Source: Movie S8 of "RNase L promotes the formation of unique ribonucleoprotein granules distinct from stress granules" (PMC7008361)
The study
The authors put synthetic double-stranded RNA, poly(I:C), into human cells to mimic viral infection, and study how the antiviral endoribonuclease RNase L relates to RNA-protein granules such as stress granules.

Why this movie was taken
To follow individual living cells over many hours after poly(I:C) lipofection. The cells are A549 human lung cells, most likely RNase L knockout, stably expressing mRuby-2-PABPC1 (red), a fluorescently tagged poly(A)-binding protein used as a stress granule marker. One field, one channel, spinning-disk confocal. White numbers on the first frame label individual cells. The printed clock runs from 30 to 810 min, about 10 min per frame; its zero is presumably the transfection, but this is not stated. No scale bar is visible.

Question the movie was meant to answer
Does the distribution of PABPC1 within cells change over time after poly(I:C), and if so when, in how many cells, and for how long?

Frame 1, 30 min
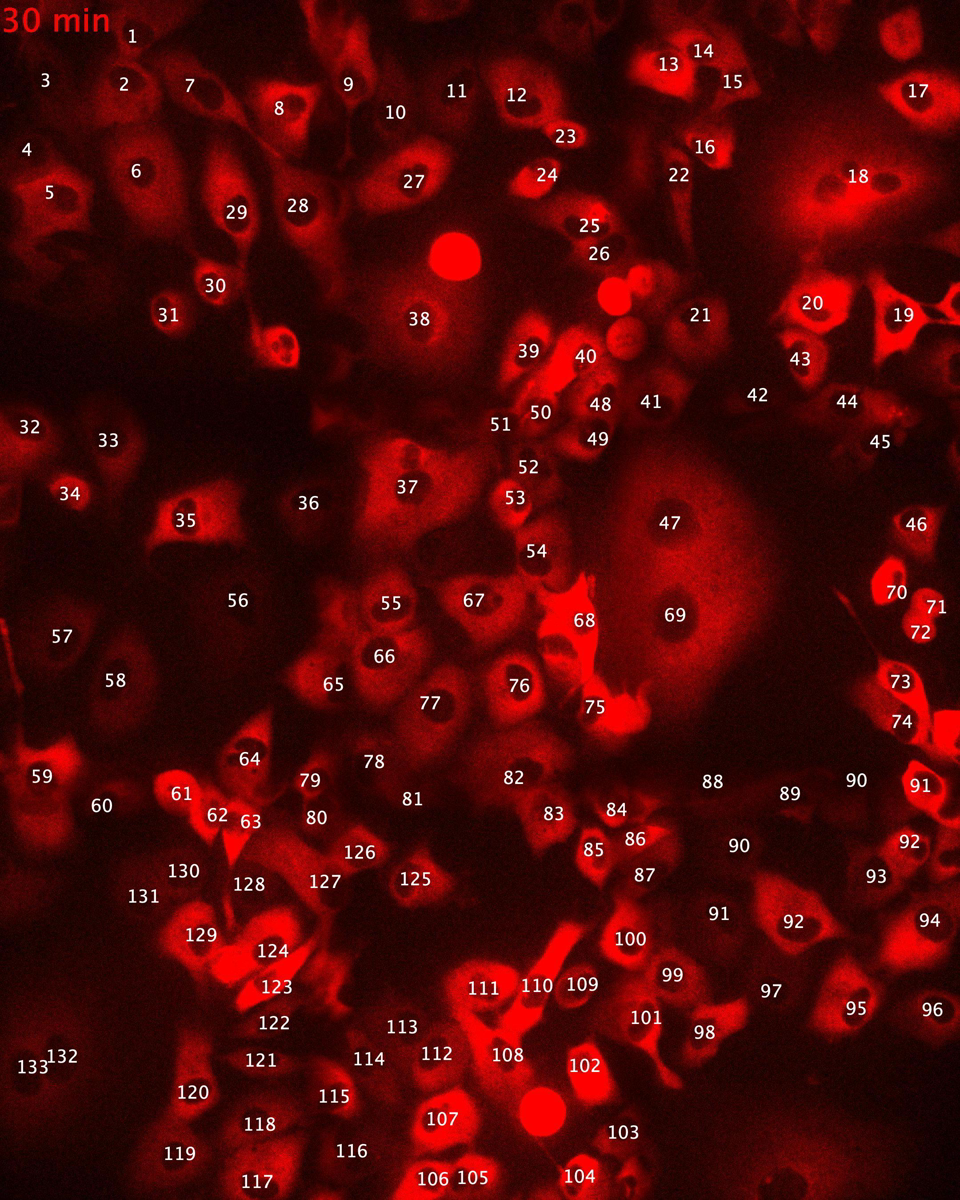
These A549 cells carry PABPC1 on the poly(A) tails of their mRNAs, where it helps stabilise messages and, through eIF4G, supports translation. Among the sensors that poly(I:C) can engage in the cytosol, two matter for these granules. PKR phosphorylates eIF2α, which blocks initiation so that untranslated mRNPs can condense with G3BP1 into stress granules. OAS enzymes make 2-5A, which activates RNase L. In cells with RNase L, widespread mRNA decay is known to inhibit stress granules and send PABPC1 into the nucleus (PMC9651596). If these are knockout cells, as is likely, the PKR arm should act on largely intact mRNA, and the movie asks when PABPC1 condenses and whether it stays condensed.

At 30 min the cells look like a pre-response baseline. PABPC1 is spread smoothly through the cytoplasm and largely excluded from nuclei, clearly so in cells 76, 77 and 125, with no convincing granules in most cells; a few specks near 44 and 45 are ambiguous. Lipoplex uptake, RNA release and PKR activation probably have not yet crossed threshold. Reporter level varies greatly between neighbours, so granules may be hard to score in the dimmest and brightest cells. Cell 18 and the giant cell labelled 47/69 appear multinucleate, while uniformly bright spheres are probably rounded mitotic or dying cells.

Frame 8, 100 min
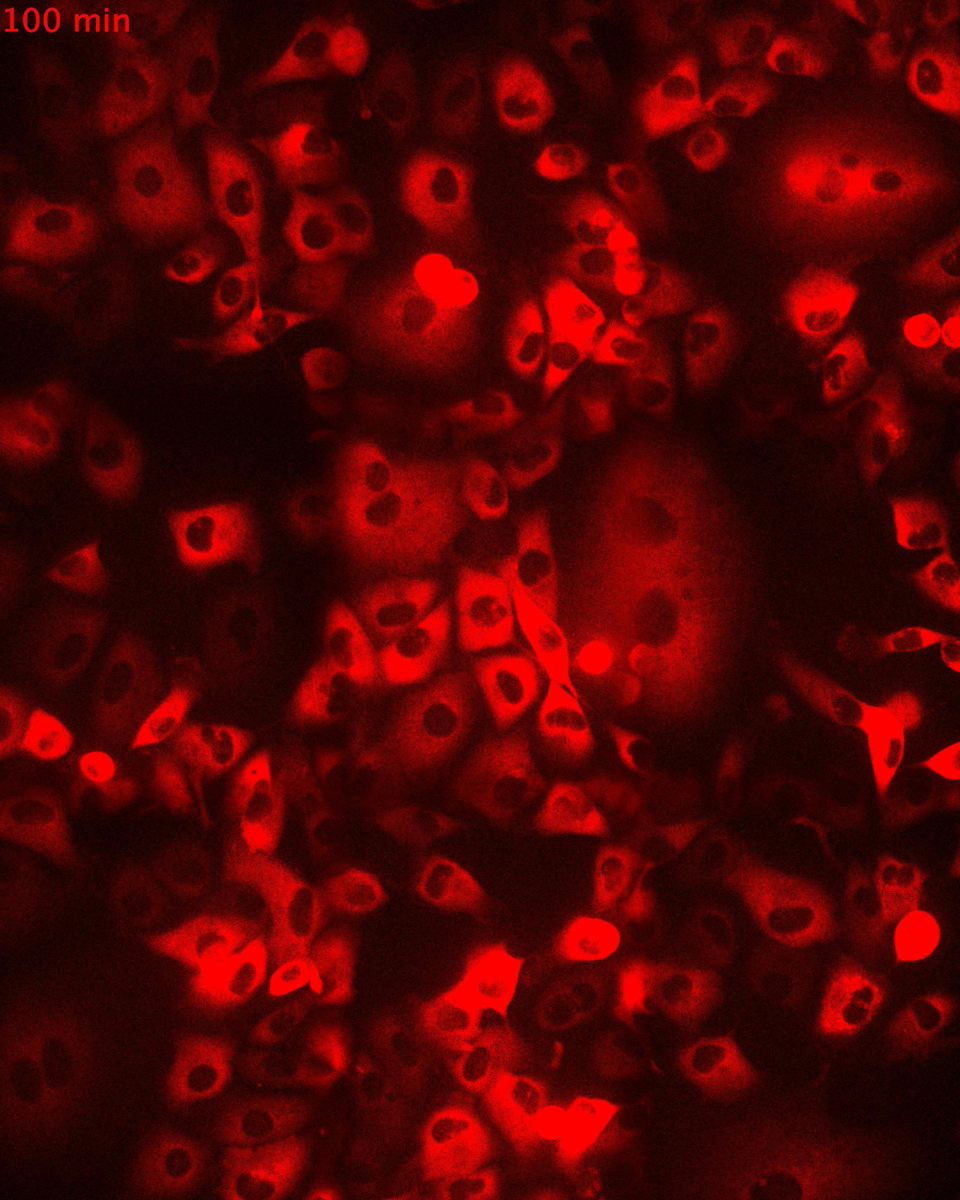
PABPC1 has barely begun to condense: 100 min still looks like the lag before the antiviral response. In cells 35, 76, 77 and 92, PABPC1 stays smooth in the cytoplasm and low in the nucleus, as expected if it remains spread over dispersed mRNPs. The only hint of change is one dim cell in the lower left of the sheet, whose cytoplasm looks faintly grainy at 100 min. The specks near 44 and 45 persist without comparable ones appearing in neighbours, so they are weak evidence for stress granules. Either PKR activation is still below threshold in nearly all cells, or eIF2α phosphorylation is too modest to assemble visible granules.

The cells meanwhile keep cycling and moving. The large sphere above cell 38 becomes two by 60 min, though both halves stay round; cells 19 and 59 round up and divide, and 94 is rounding at 100 min. At least some bright spheres are therefore mitotic, and poly(I:C) has not visibly halted division.

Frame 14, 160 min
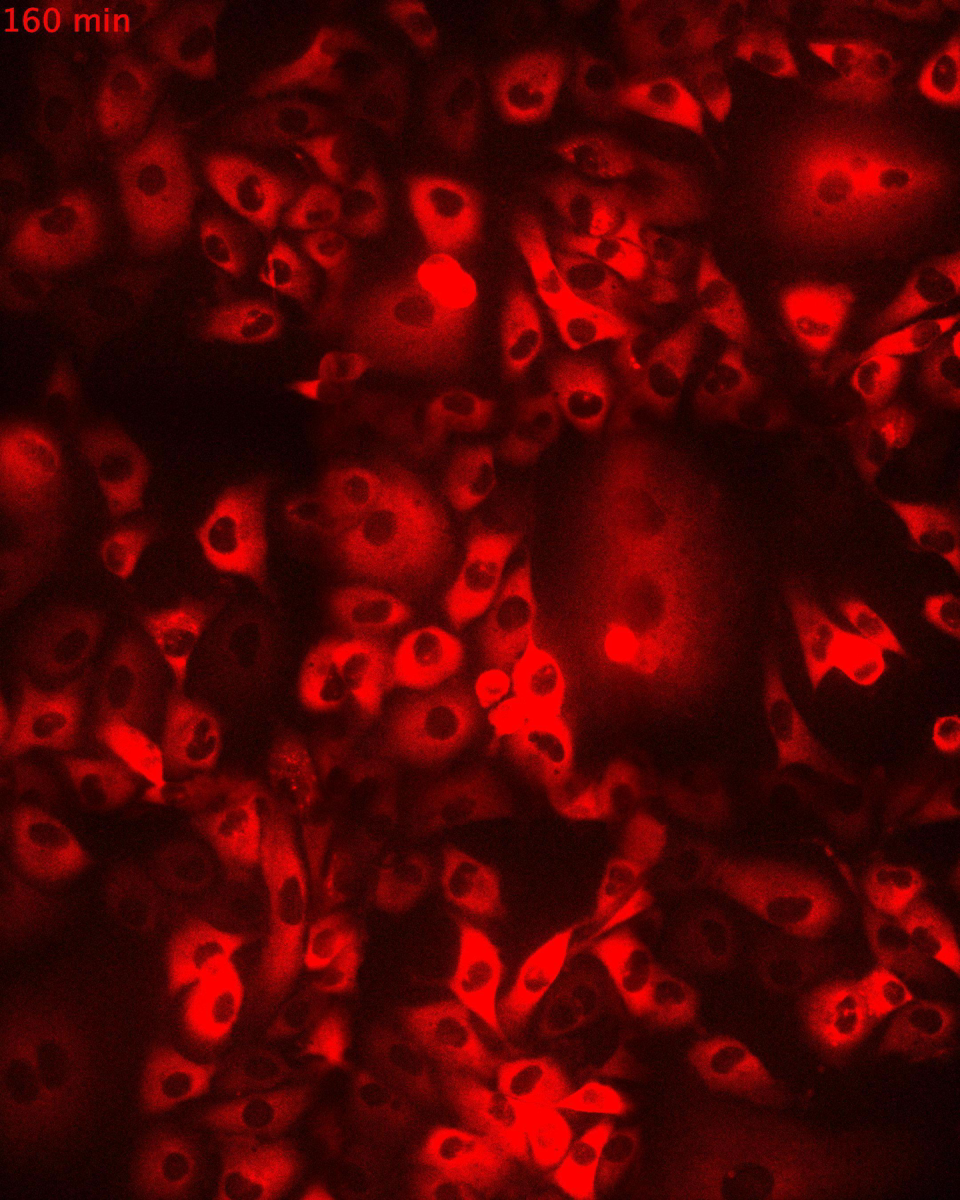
Most A549 cells still hold PABPC1 smoothly in the cytoplasm and out of the nucleus, so there is no population-wide condensation by 160 min. A few are starting to respond: one dim cell in the lower left of the cell sheet shows fine PABPC1 specks by 110 min that persist to 160 min, and a spindle-shaped cell above it becomes speckled by about 150-160 min. If these are stress granules, PKR has probably crossed threshold there first, perhaps because these cells took up more poly(I:C). Specks in a dim cell could also be lysosomal tag fragments or early damage, but a second cell following makes stress granules more likely.

Division continues. One bright sphere splits at 120 min and its daughters are flattening by 150-160 min; a cell beside the central giant binucleate cell rounds up by 130 min and appears divided by 160 min. Mitotic entry and exit therefore still work. A bright pair lying over a large flat cell stays round throughout, either poorly attached or dying.

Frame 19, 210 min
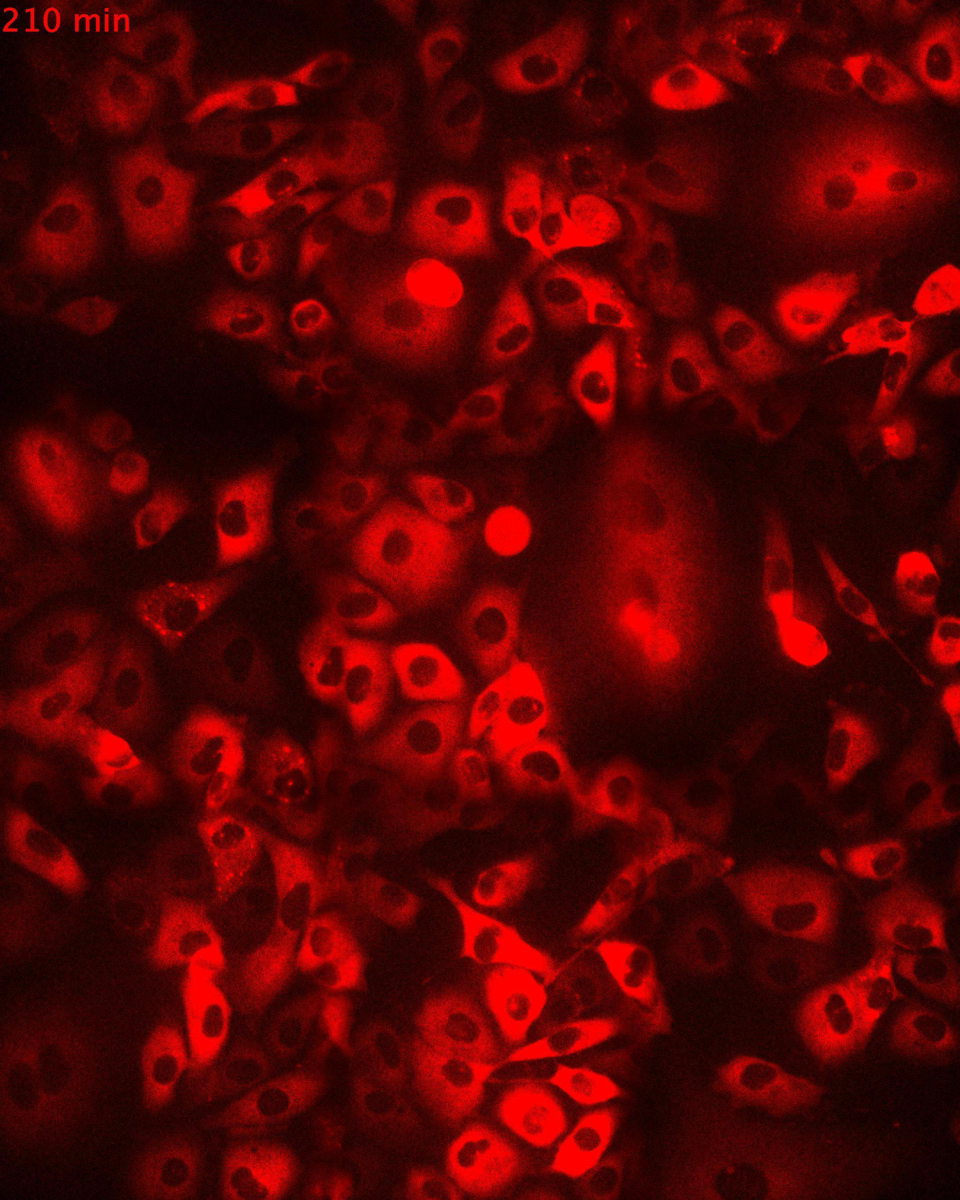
Stress granule assembly now appears to be starting, one cell at a time. The dim cell in the lower left that showed the first specks now holds larger, brighter PABPC1 foci. The specks in the spindle-shaped cell above it resolve into many discrete cytoplasmic granules by 180-210 min. The cell just below the dim cell, smooth at 160 min, becomes granular around 200 min, and a few cells near the top edge also look punctate. That more neighbours follow strengthens the stress granule reading over isolated debris, although one marker cannot prove it.

Most cells remain smooth, so each cell probably crosses its PKR-eIF2α threshold at its own time, set by its poly(I:C) dose and sensor level. Nuclei of the granular cells stay largely dark, with no sign yet of the diffuse PABPC1 import known from RNase L activation. The dim cell and the one below it do show one or two bright spots inside the nuclear outline, which could be nuclear foci or granules lying above or below the nucleus.

Mitosis continues: a cell on the left rounds up by 180 min and splits by 200-210 min, while another beside the giant binucleate cell is fully round by 210 min.

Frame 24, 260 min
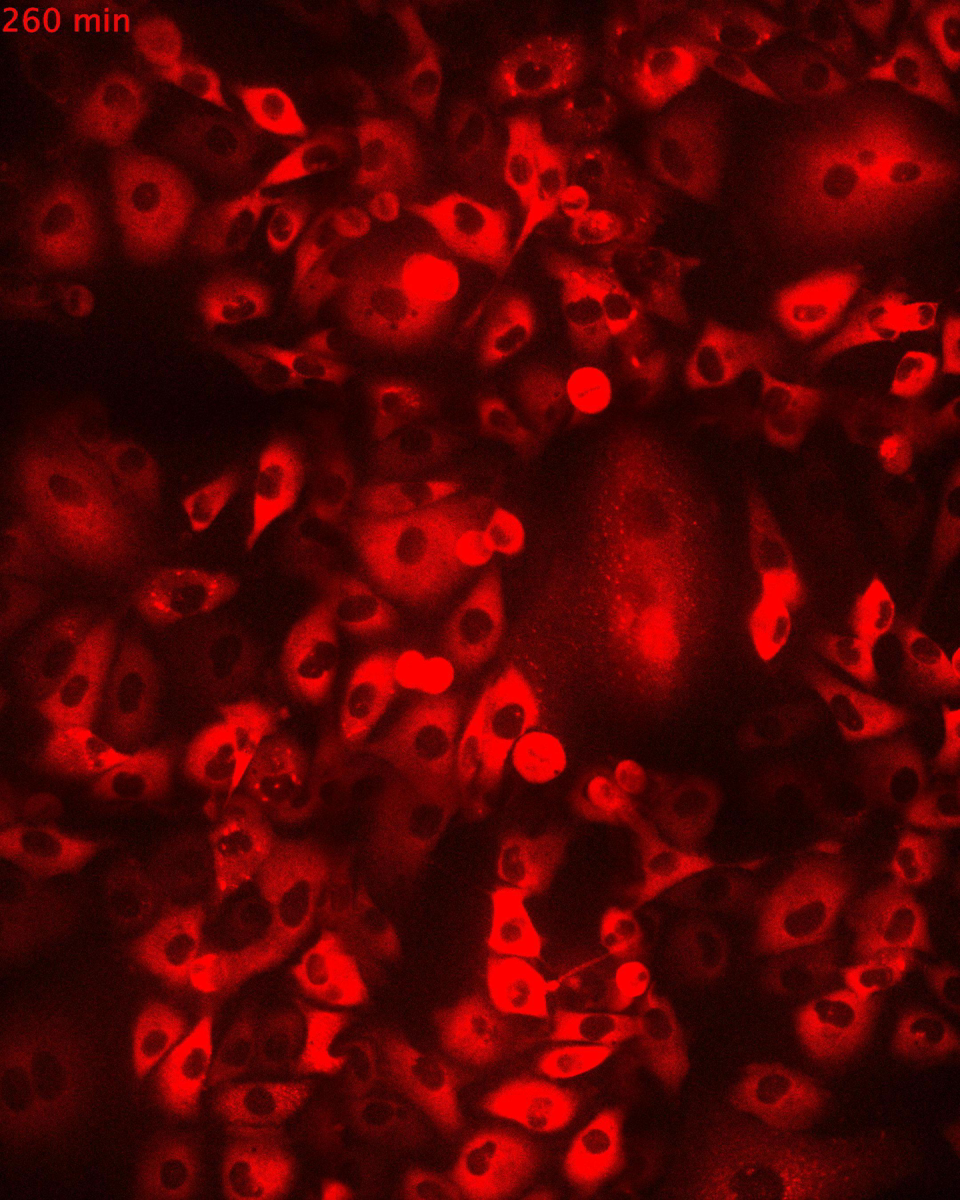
PABPC1 condensation is spreading to more cells, and in the giant binucleate cell at the centre it happens abruptly. This cell's cytoplasm is smooth through 250 min but peppered with small foci at 260 min, around both nuclei and out to its periphery. Such near-synchronous onset fits a threshold: once eIF2α phosphorylation releases enough mRNA from polysomes, G3BP1 and RNA are known to condense cooperatively. The many small foci probably represent nucleation before fusion. Onset is more gradual elsewhere: a large, dim cell at the lower right turns speckled from about 240 min and clearly granular by 260 min. A cell near the top edge is granular by 220 min.

The early responders still hold granules, about an hour or more after onset, and granular cells keep largely dark nuclei, so there is no visible diffuse PABPC1 import. Most cells remain smooth.

Mitosis continues alongside: three cells round up, one of which splits by 260 min while the other two show a dark metaphase-like plate, and the long-round sphere beside the giant cell also divides. Cell-cycle progression is therefore not globally blocked.

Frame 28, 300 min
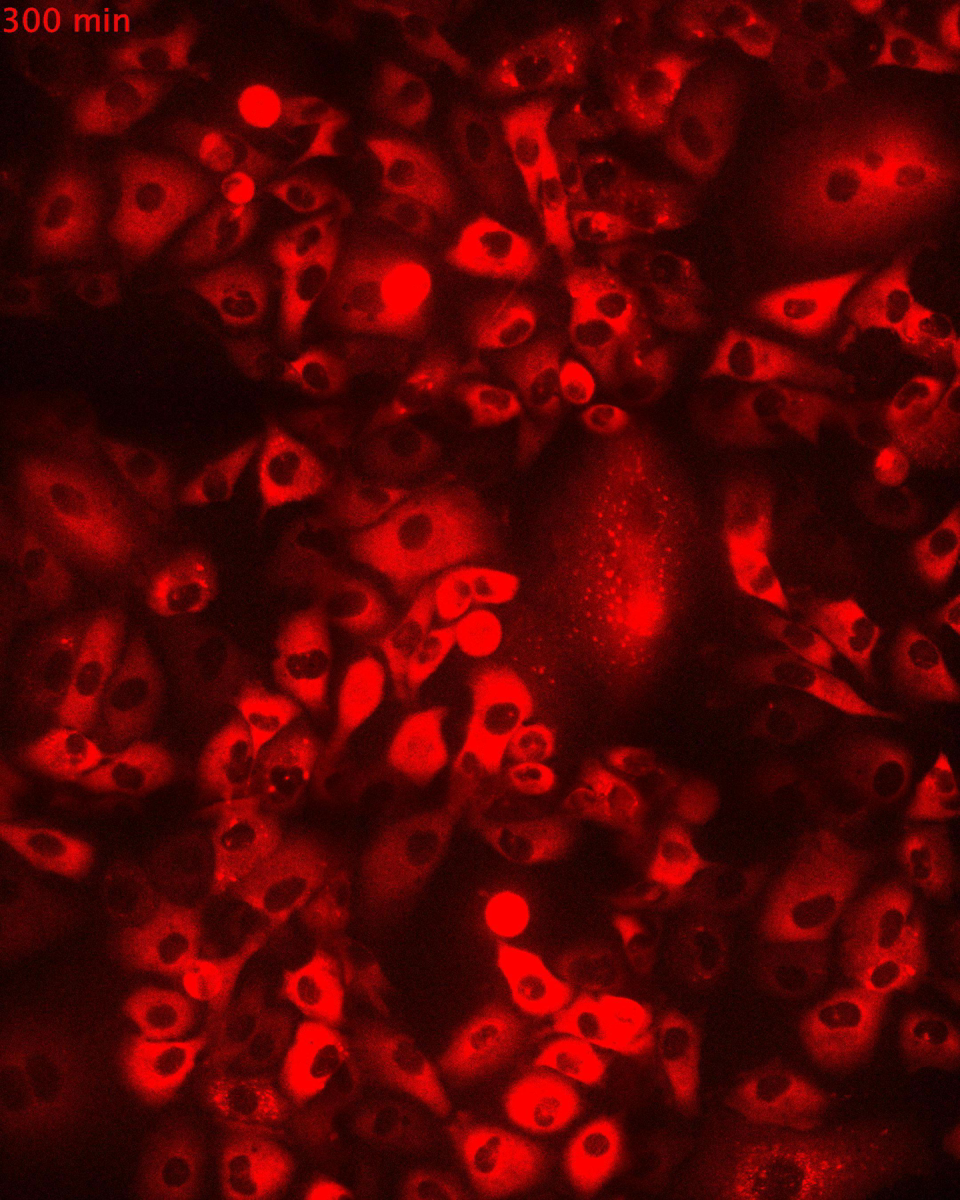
Stress granules in the giant binucleate cell are maturing: the many fine PABPC1 foci of 260 min become fewer, larger and brighter by 280–300 min. This is what coarsening would produce, with small condensates fusing or growing as more untranslated mRNP joins, though 10 min steps cannot separate the two. Some small foci remain toward the periphery. The large dim cell at the lower right follows, its foci now brighter around the nucleus, and a cell at the lower left with faint specks at 260 min is clearly granular by 300 min. Early responders still hold granules, which suggests sustained eIF2α phosphorylation. Their nuclei stay dark, consistent with limited RNase L activity, and most cells remain smooth.

Both cells with metaphase-like plates divide by 270 min, and their daughters soon show PABPC1-poor nuclei again, so nuclear exclusion is restored after mitosis. Three smooth cells newly round up by 290–300 min, probably entering mitosis.

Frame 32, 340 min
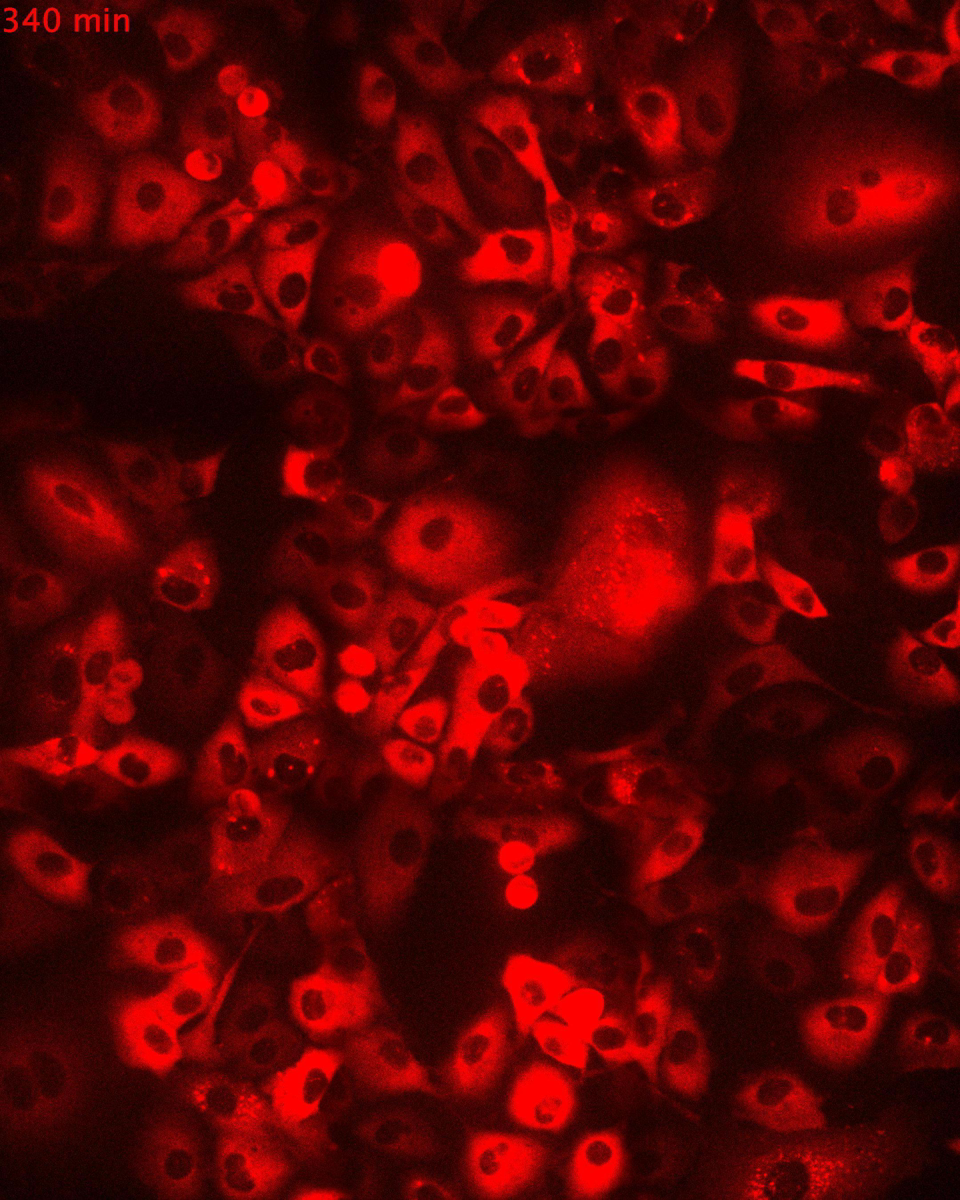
Stress granules are persisting in responders, including the giant binucleate cell. Its PABPC1 foci stay distinct through 320 min. At 330-340 min they are harder to see over the cell centre as the body becomes more compact and brighter, but they remain clear along the thinner flank beside its neighbours. Retraction has thickened the cell and probably buries granules in out-of-focus signal, so this is not evidence that eIF2α has been dephosphorylated and mRNPs returned to translation.

New assembly continues. One of two recently divided cells, probably sisters, is smooth at 300 min but granular by 330-340 min, while the other stays smooth. Shared origin, if that is what it is, therefore does not set the timing; unequal poly(I:C) inheritance is one possible reason. The large lower-right cell remains granular, and granular cells' nuclei stay largely dark.

Several smooth cells round up and divide, some after showing a metaphase-like plate, so mitosis still proceeds in these cells.

